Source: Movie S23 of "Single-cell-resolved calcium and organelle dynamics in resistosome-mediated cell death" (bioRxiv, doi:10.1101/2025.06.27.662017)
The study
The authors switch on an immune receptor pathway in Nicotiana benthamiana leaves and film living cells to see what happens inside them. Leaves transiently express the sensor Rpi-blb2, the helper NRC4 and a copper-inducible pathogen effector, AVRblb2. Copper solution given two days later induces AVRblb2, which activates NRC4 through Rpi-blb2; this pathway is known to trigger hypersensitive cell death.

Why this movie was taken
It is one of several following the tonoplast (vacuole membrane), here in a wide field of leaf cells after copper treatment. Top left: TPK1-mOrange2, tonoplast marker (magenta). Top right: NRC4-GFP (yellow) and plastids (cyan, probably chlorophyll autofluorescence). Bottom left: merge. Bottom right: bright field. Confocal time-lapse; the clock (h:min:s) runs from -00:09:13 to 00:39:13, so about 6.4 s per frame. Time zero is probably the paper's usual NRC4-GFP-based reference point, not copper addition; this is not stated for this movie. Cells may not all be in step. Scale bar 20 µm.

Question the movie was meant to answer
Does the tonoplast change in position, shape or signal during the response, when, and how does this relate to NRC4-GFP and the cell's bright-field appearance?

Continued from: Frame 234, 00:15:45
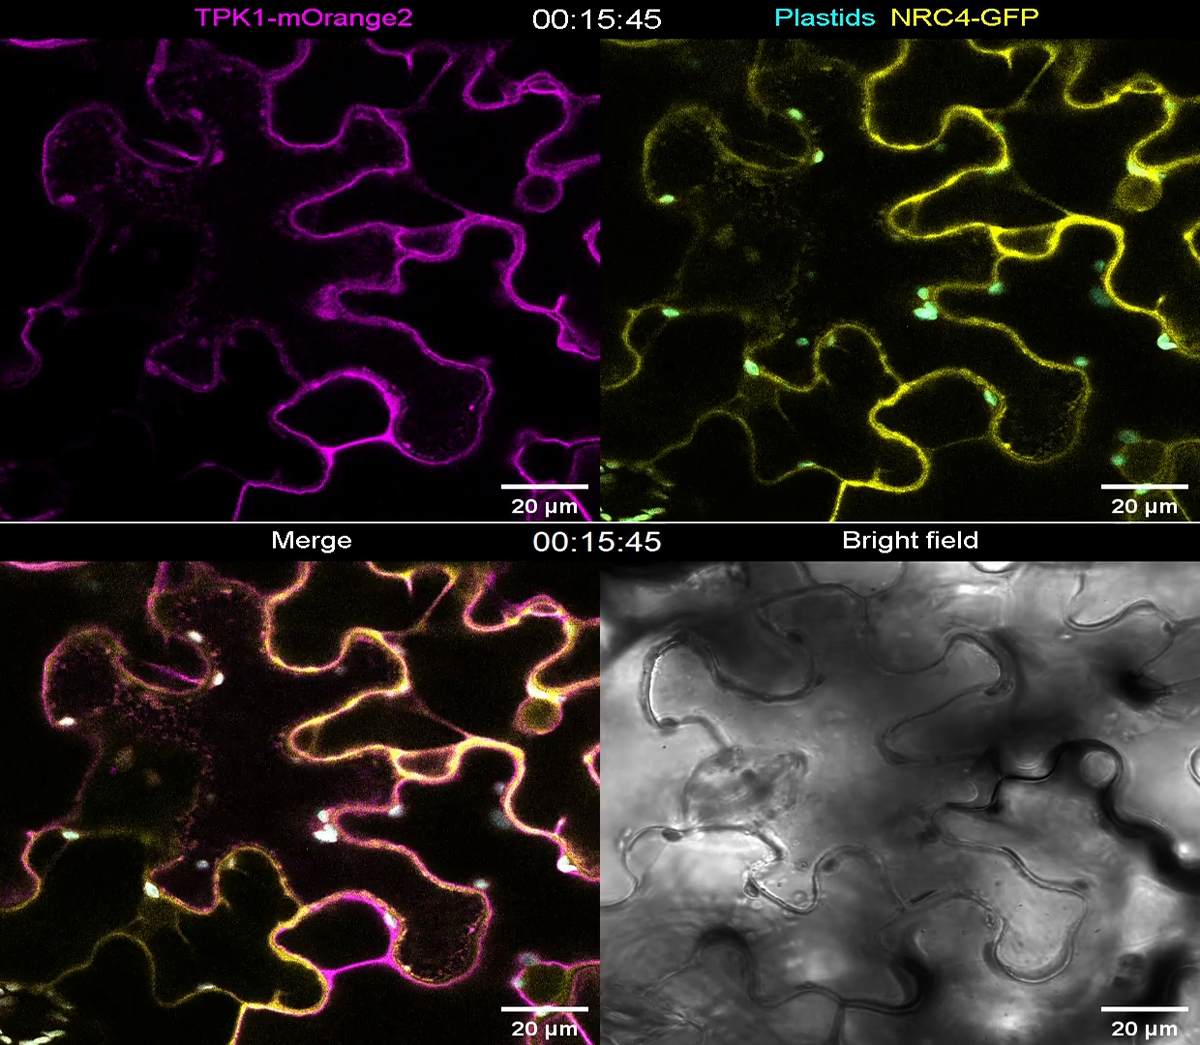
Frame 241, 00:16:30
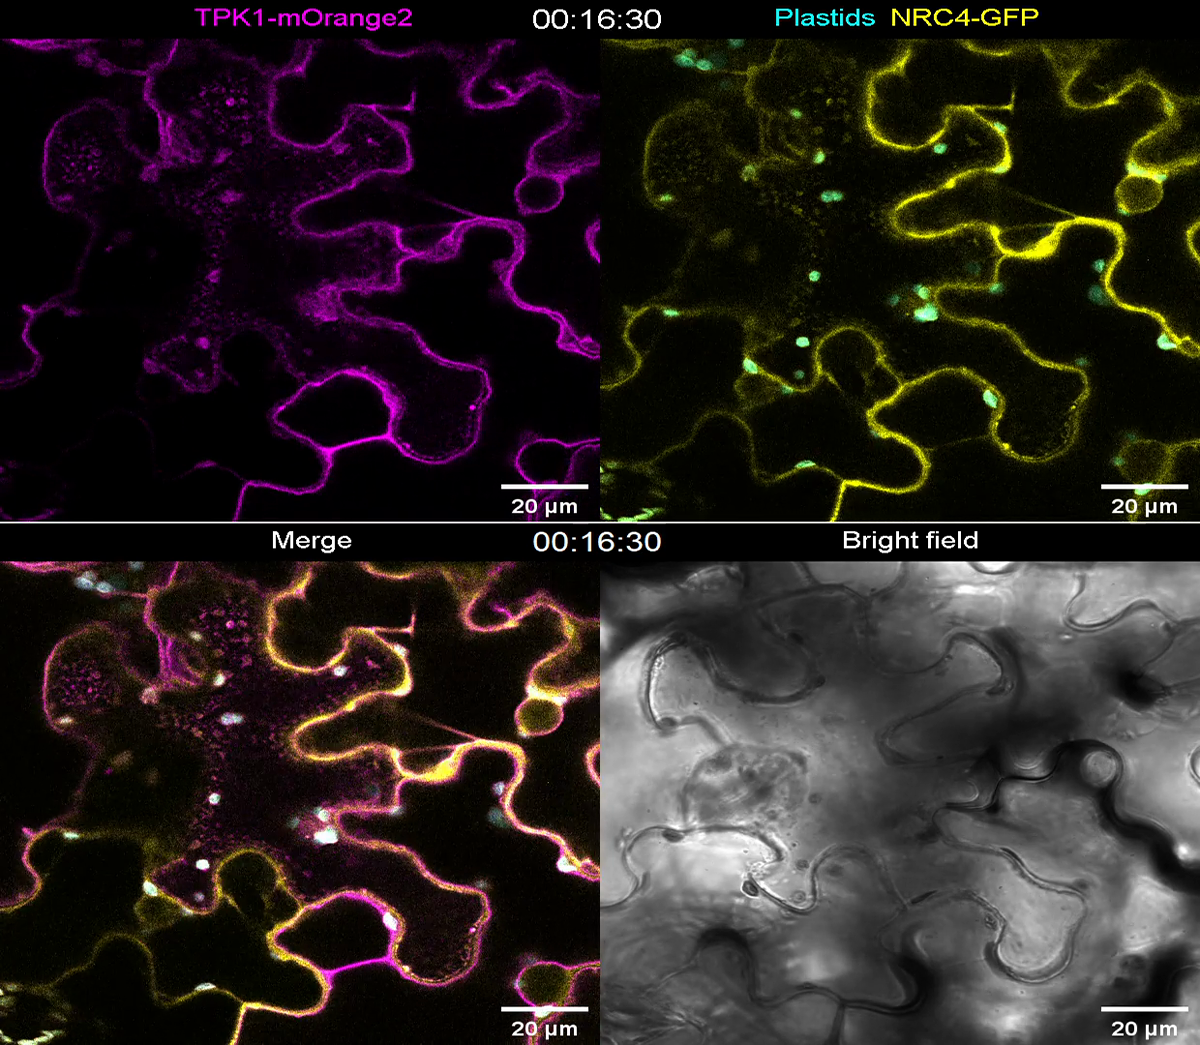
The large left-hand cell, arrested since about time zero, has entered a new stage. From about 15:55, its peripheral layer comes into view face-on across the cell: coarse TPK1 speckles, many matched by NRC4-GFP, spread from the earlier band through its middle and upper lobe, and rounded plastids appear among them. A faint TPK1 haze also begins to fill its formerly dark interior. The change builds over successive frames and is confined to this cell, while walls and nuclei elsewhere keep their focus, so refocusing is unlikely. The cell surface is probably sinking into this section as turgor falls. The haze could also be tonoplast fragments entering a ruptured vacuole; no marker of vacuolar sap is present to decide.

In the neighbouring lobe at the upper left, the TPK1 fold crumples into a tangled patch. The right-hand cells are still motile: the lens-shaped pocket closes into a thick NRC4-GFP-rich wedge of cytoplasm, a strand above it re-angles, and the poorly TPK1-expressing cell reshapes its own strands. Their vacuoles stay dark and no rupture is visible, so the cells are clearly out of step.

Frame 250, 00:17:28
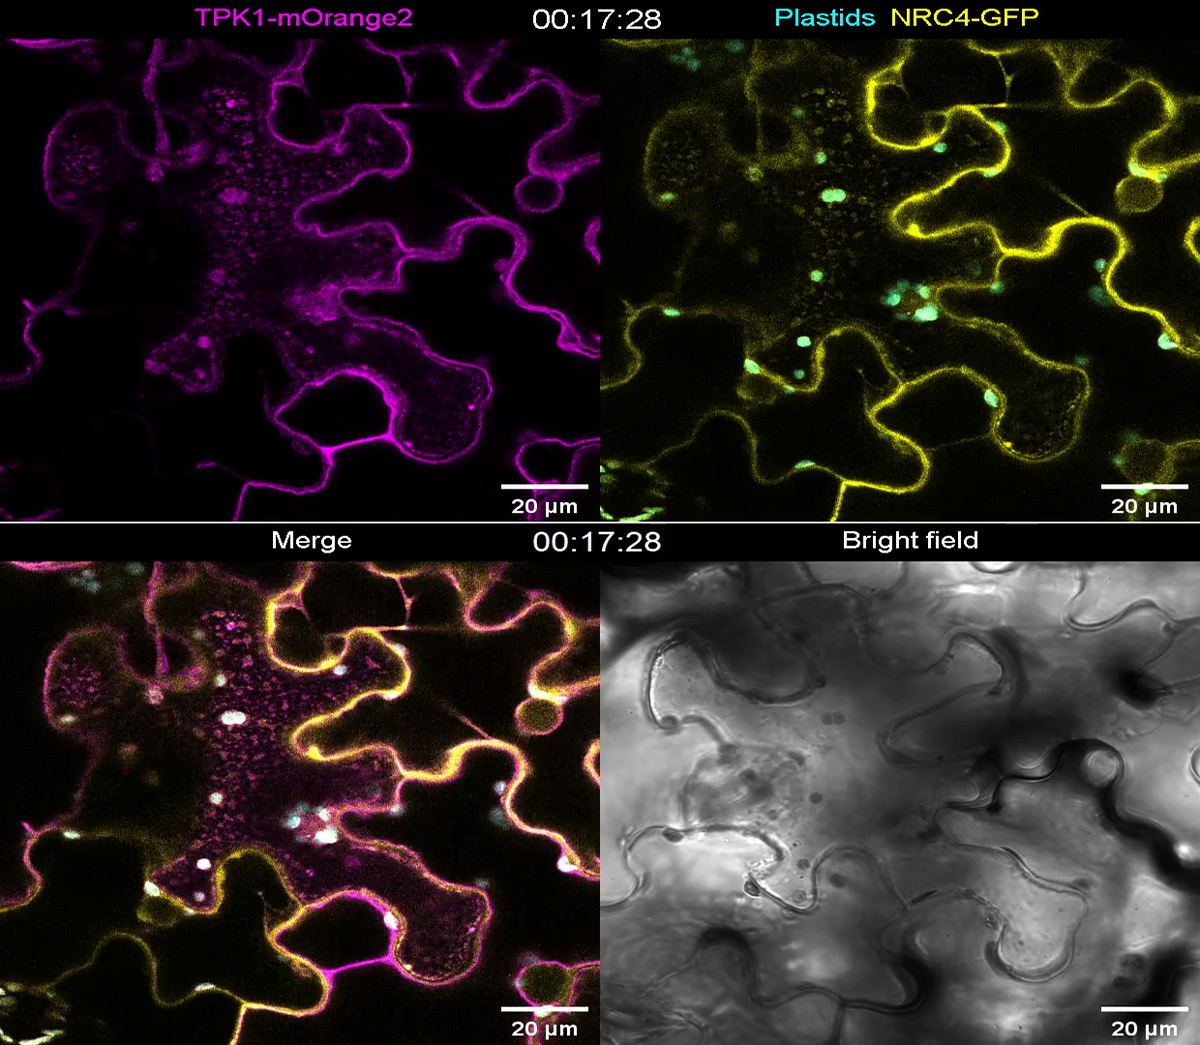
The large left-hand cell is still changing, and the coarse speckling is neither flicker nor a passing fold. Over the minute, TPK1 speckles persist and fill in through its middle and lobes, many with dim NRC4-GFP. Between them, the once dark interior fills with a diffuse TPK1 haze and a weaker rise in NRC4-GFP, while the neighbours' vacuoles stay dark. At the base of the lower lobes a rounded body returns to view, with plastids appearing around it one after another, so its nucleus is probably being carried into the section. In the lower-right lobe, a second TPK1 line now runs just inside the edge. Small round bodies also become visible in bright field, while the walls stay put. The right-hand nucleus keeps its size and sharpness, so a field-wide focus shift is unlikely. The cell's surface is more probably sinking or pulling inward as turgor falls. Tonoplast vesicles in a ruptured vacuole would also give speckles and haze, so rupture is now possible but not shown; matching TPK1 speaks against the speckles being NRC4 puncta alone.

Next to it, the neighbour's tangled fold shrinks to a narrow strand. The right-hand cell flattens its wedge back into the wall layer, and its upper neighbour shows new branched strands, so both remain motile with dark, intact vacuoles.

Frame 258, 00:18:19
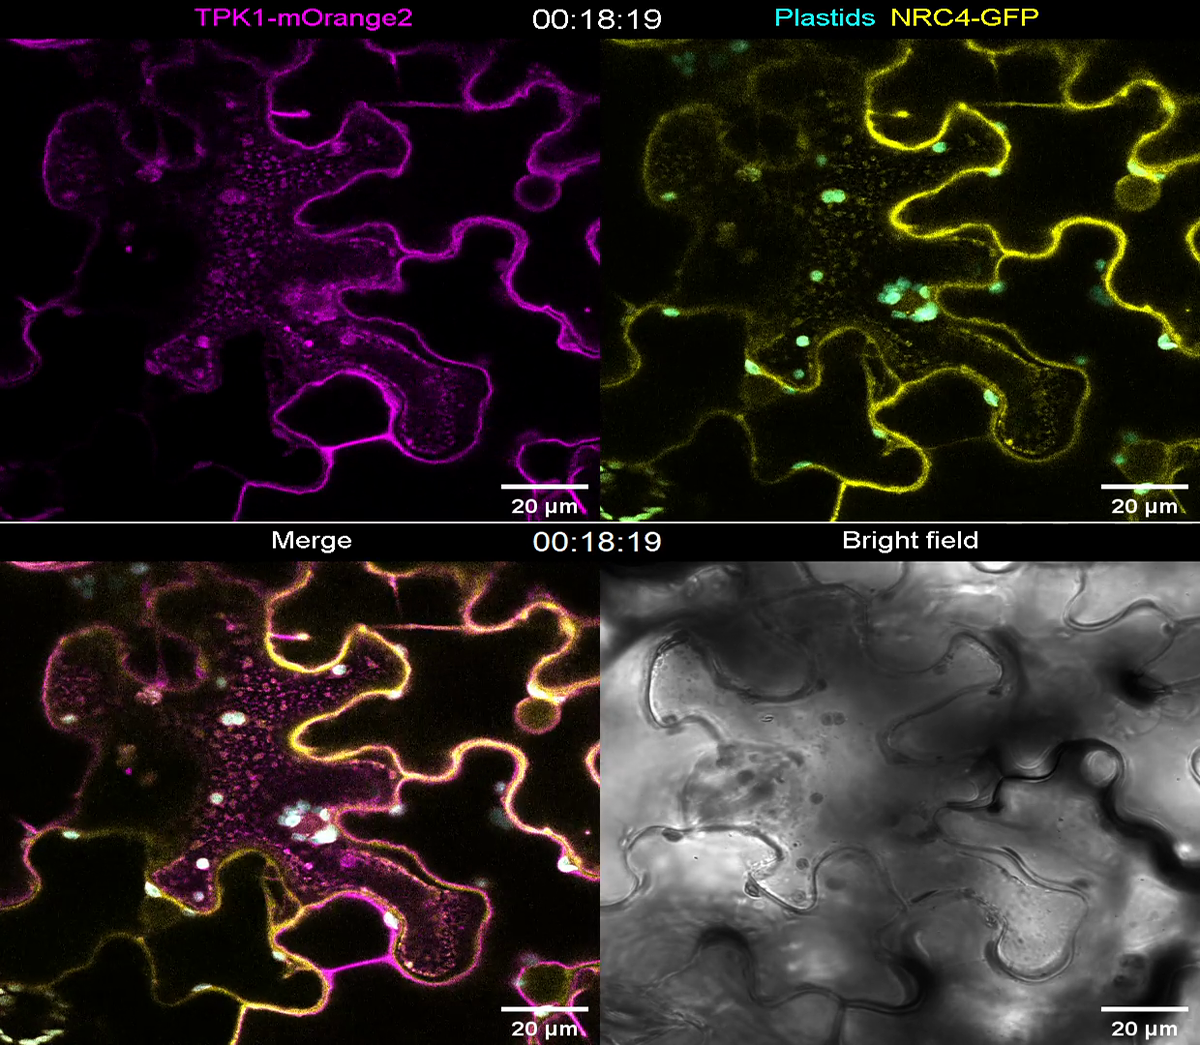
The large left-hand cell is now shrinking away from its wall, the strongest evidence so far that it is losing turgor. Along the upper side of its lower-right lobe, a dark gap a few micrometres wide opens over about half a minute between the neighbour's smooth edge, which stays with the wall, and a broken inner line carrying TPK1 and dim NRC4-GFP. A shorter inner line appears in the middle lobe. If only the tonoplast had lifted, NRC4-GFP-containing cytoplasm should fill the gap. Its darkness instead suggests the whole protoplast has retracted, probably because a leaking plasma membrane lets ions and water escape, though no plasma membrane marker confirms this. Bright-field walls hold.

TPK1 speckles persist between these edges, consistent with surface layers sinking into view; haze in the lobes does not establish tonoplast rupture.

Neighbours remain active: the upper right-hand cell loses its branched strands but regrows a short, bead-tipped one, while the poorly TPK1-expressing cell builds a strand network.

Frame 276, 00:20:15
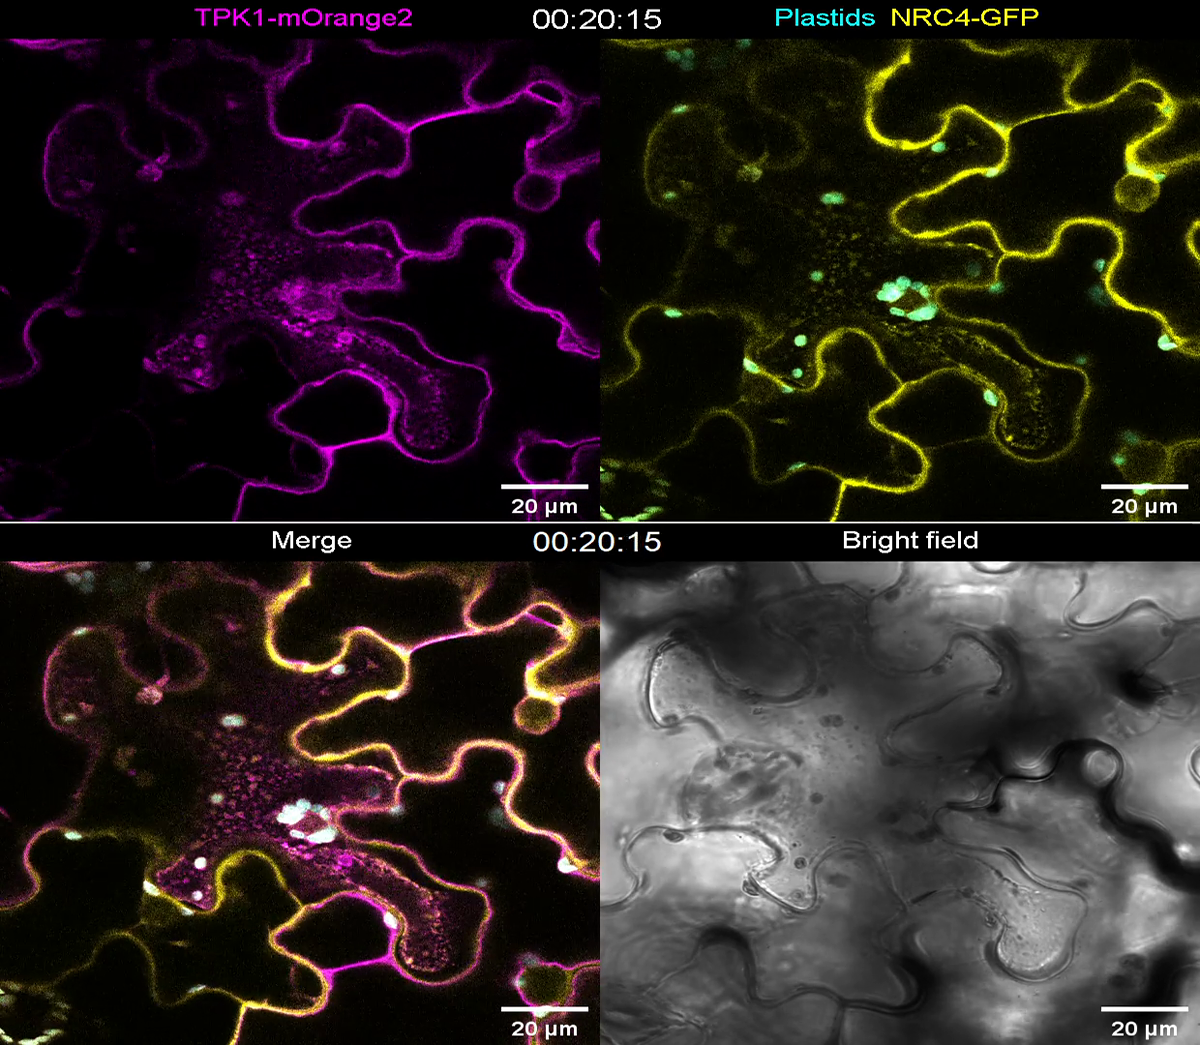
The large left-hand cell's protoplast is still retracting, slowly and unevenly. The dark gap in its lower-right lobe widens, and the broken inner edge becomes a thicker, speckled band of TPK1 and dim NRC4-GFP. The inner line in the middle lobe also lengthens. The cytoplasm and tonoplast therefore seem to withdraw together, with cytoplasm crowding at the shrinking edge. The upper lobe meanwhile loses most of its TPK1 speckles, while those in the middle and lower lobes remain. The surface layer there has probably sunk below this optical plane, so the loss need not mean tonoplast breakdown. Sustained water loss would explain both. Wall outlines hold, and haze still leaves rupture unresolved.

Neighbours remain motile, so the shrinkage is local. The upper right-hand cell expands its bead-tipped strand into a branched loop within about a minute, then folds it back into the wall layer, while a TPK1-rich strand forms nearby. The poorly TPK1-expressing cell clears most of its strands; its vacuole stays dark.

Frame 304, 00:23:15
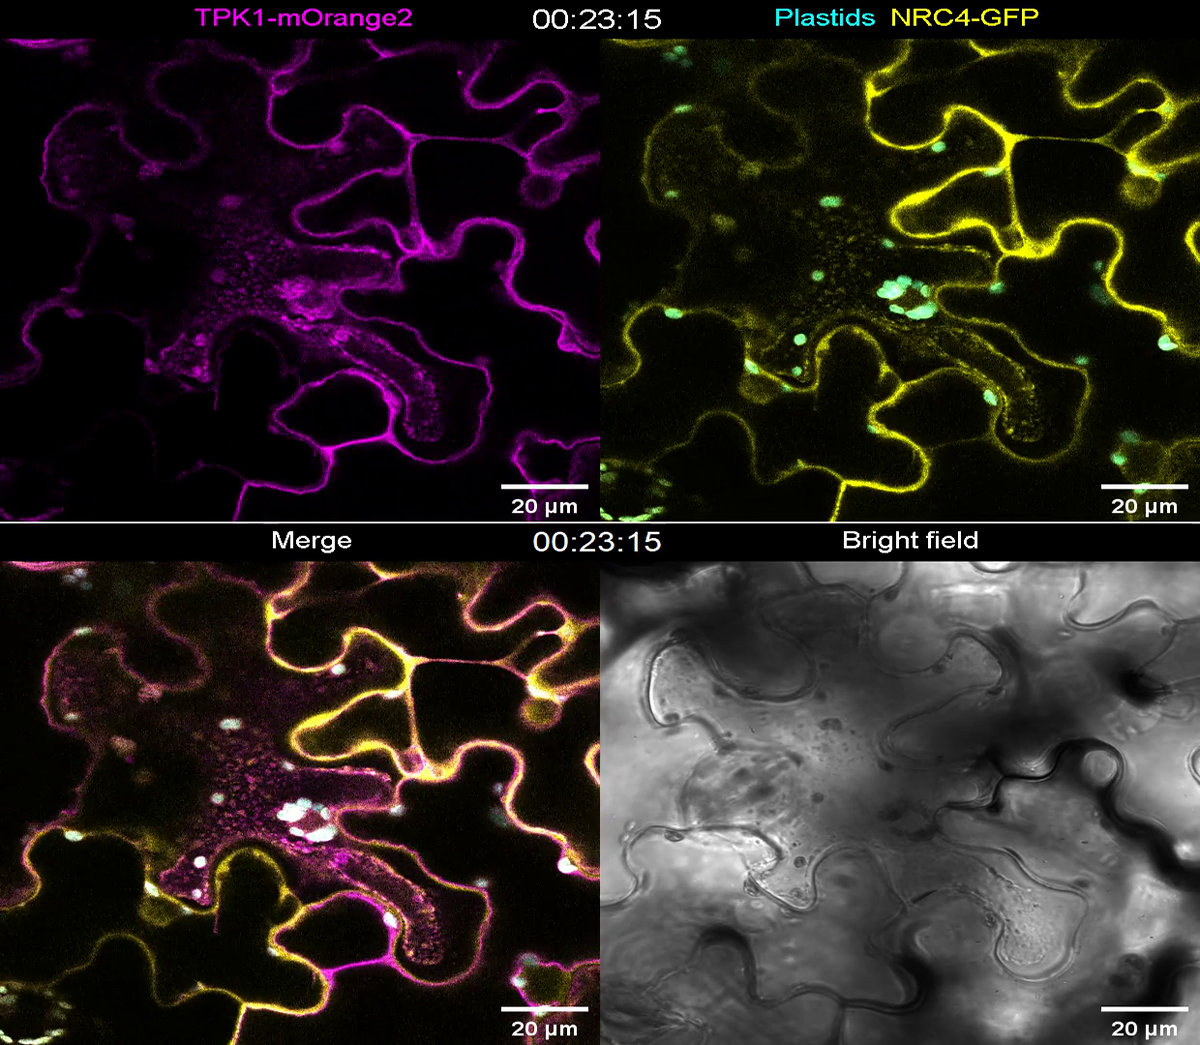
The large left-hand cell's protoplast keeps withdrawing, steadily rather than in a sudden collapse. In its lower-right lobe the gap is uneven: about 4 µm along the upper side and at the tip, where the speckled body is still pulling back, and roughly 12 µm on the far side. The cell therefore shrinks away from the outer curve of the lobe while staying close to the inner curve. The inner line along the middle lobe becomes clearer, while walls hold in bright field. The gap stays dark, so NRC4-GFP is not visibly escaping. The plasma membrane is probably losing ions and water while still retaining most protein, although a weak leak would be hard to detect. Persistent speckles and haze still leave tonoplast rupture unresolved.

The upper right-hand neighbour remains fully motile. Its TPK1-rich strand spreads into a sheet and clears, then a spur from the opposite wall lengthens within about a minute into a strand spanning the vacuole, with NRC4-GFP inside. The poorly TPK1-expressing cell extends one long strand and retracts it to a stub. Both vacuoles stay dark, so the cells are still out of step.

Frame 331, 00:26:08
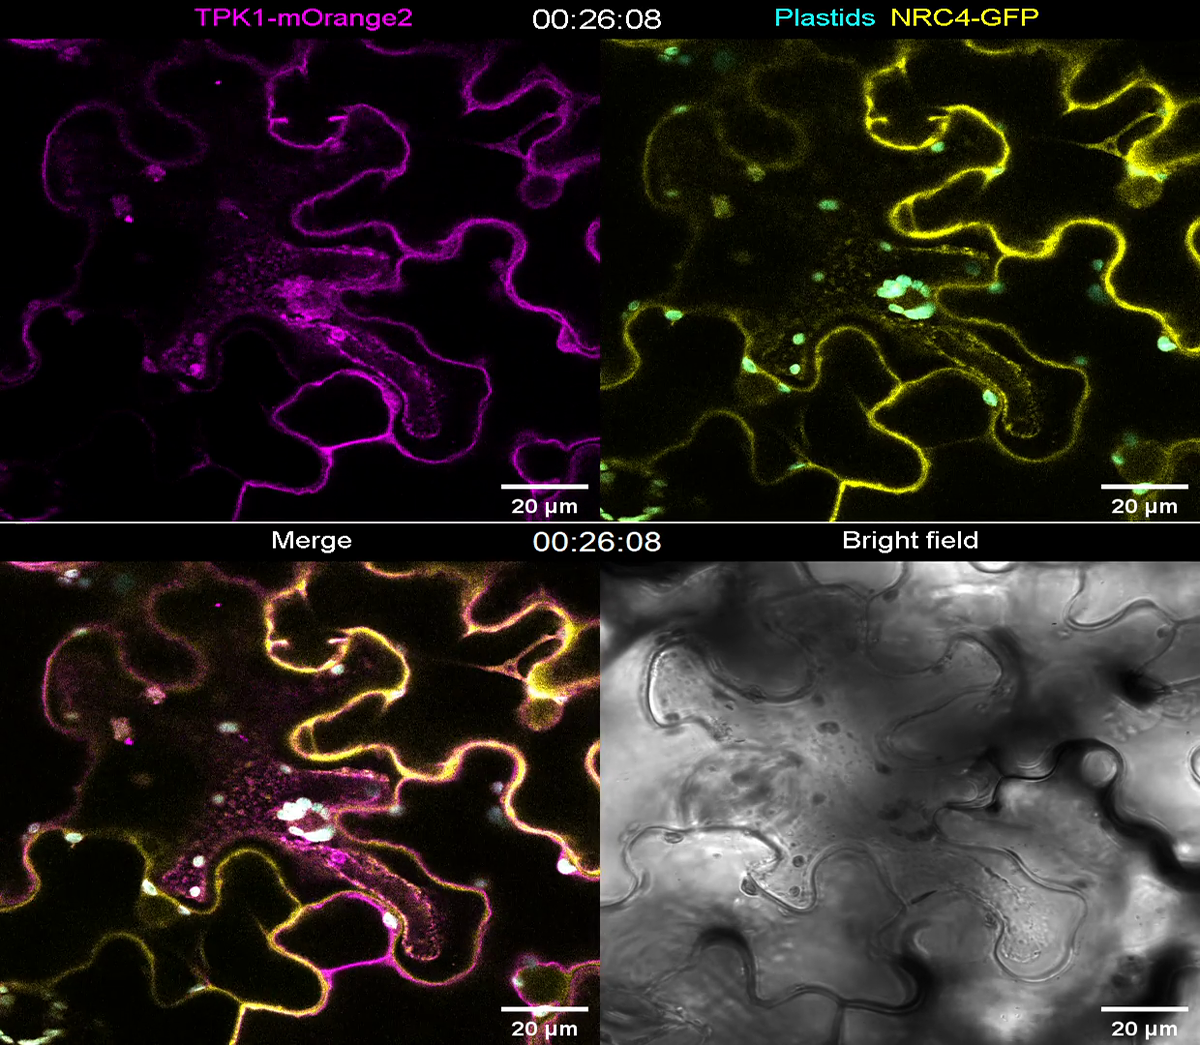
The large left-hand cell's protoplast is still retracting, but more slowly. In its lower-right lobe the gaps along the sides have almost stopped widening, while the tip creeps back by a little under 1 µm over three minutes, about half its earlier pace, and the TPK1 and NRC4-GFP band rounds into a clearer loop there. Water loss is therefore probably slowing and not finished. The gap stays dark and the bright-field wall holds. Speckles become finer and dimmer through the cell's middle, including its NRC4-GFP, so the surface layer may still be sinking out of this section. The fading could also reflect tonoplast breakdown or bleaching, and does not establish rupture.

The upper right-hand neighbour remains motile. It loses one long strand within about 30 seconds, then thins another back to a branched stub beside the nucleus. In its upper lobe, strands briefly form a loop and clear, before fresh spurs project from opposite walls. The poorly TPK1-expressing cell forms and dismantles a strand loop within two minutes. Both vacuoles remain dark, with NRC4-GFP still mostly continuous along their edges.

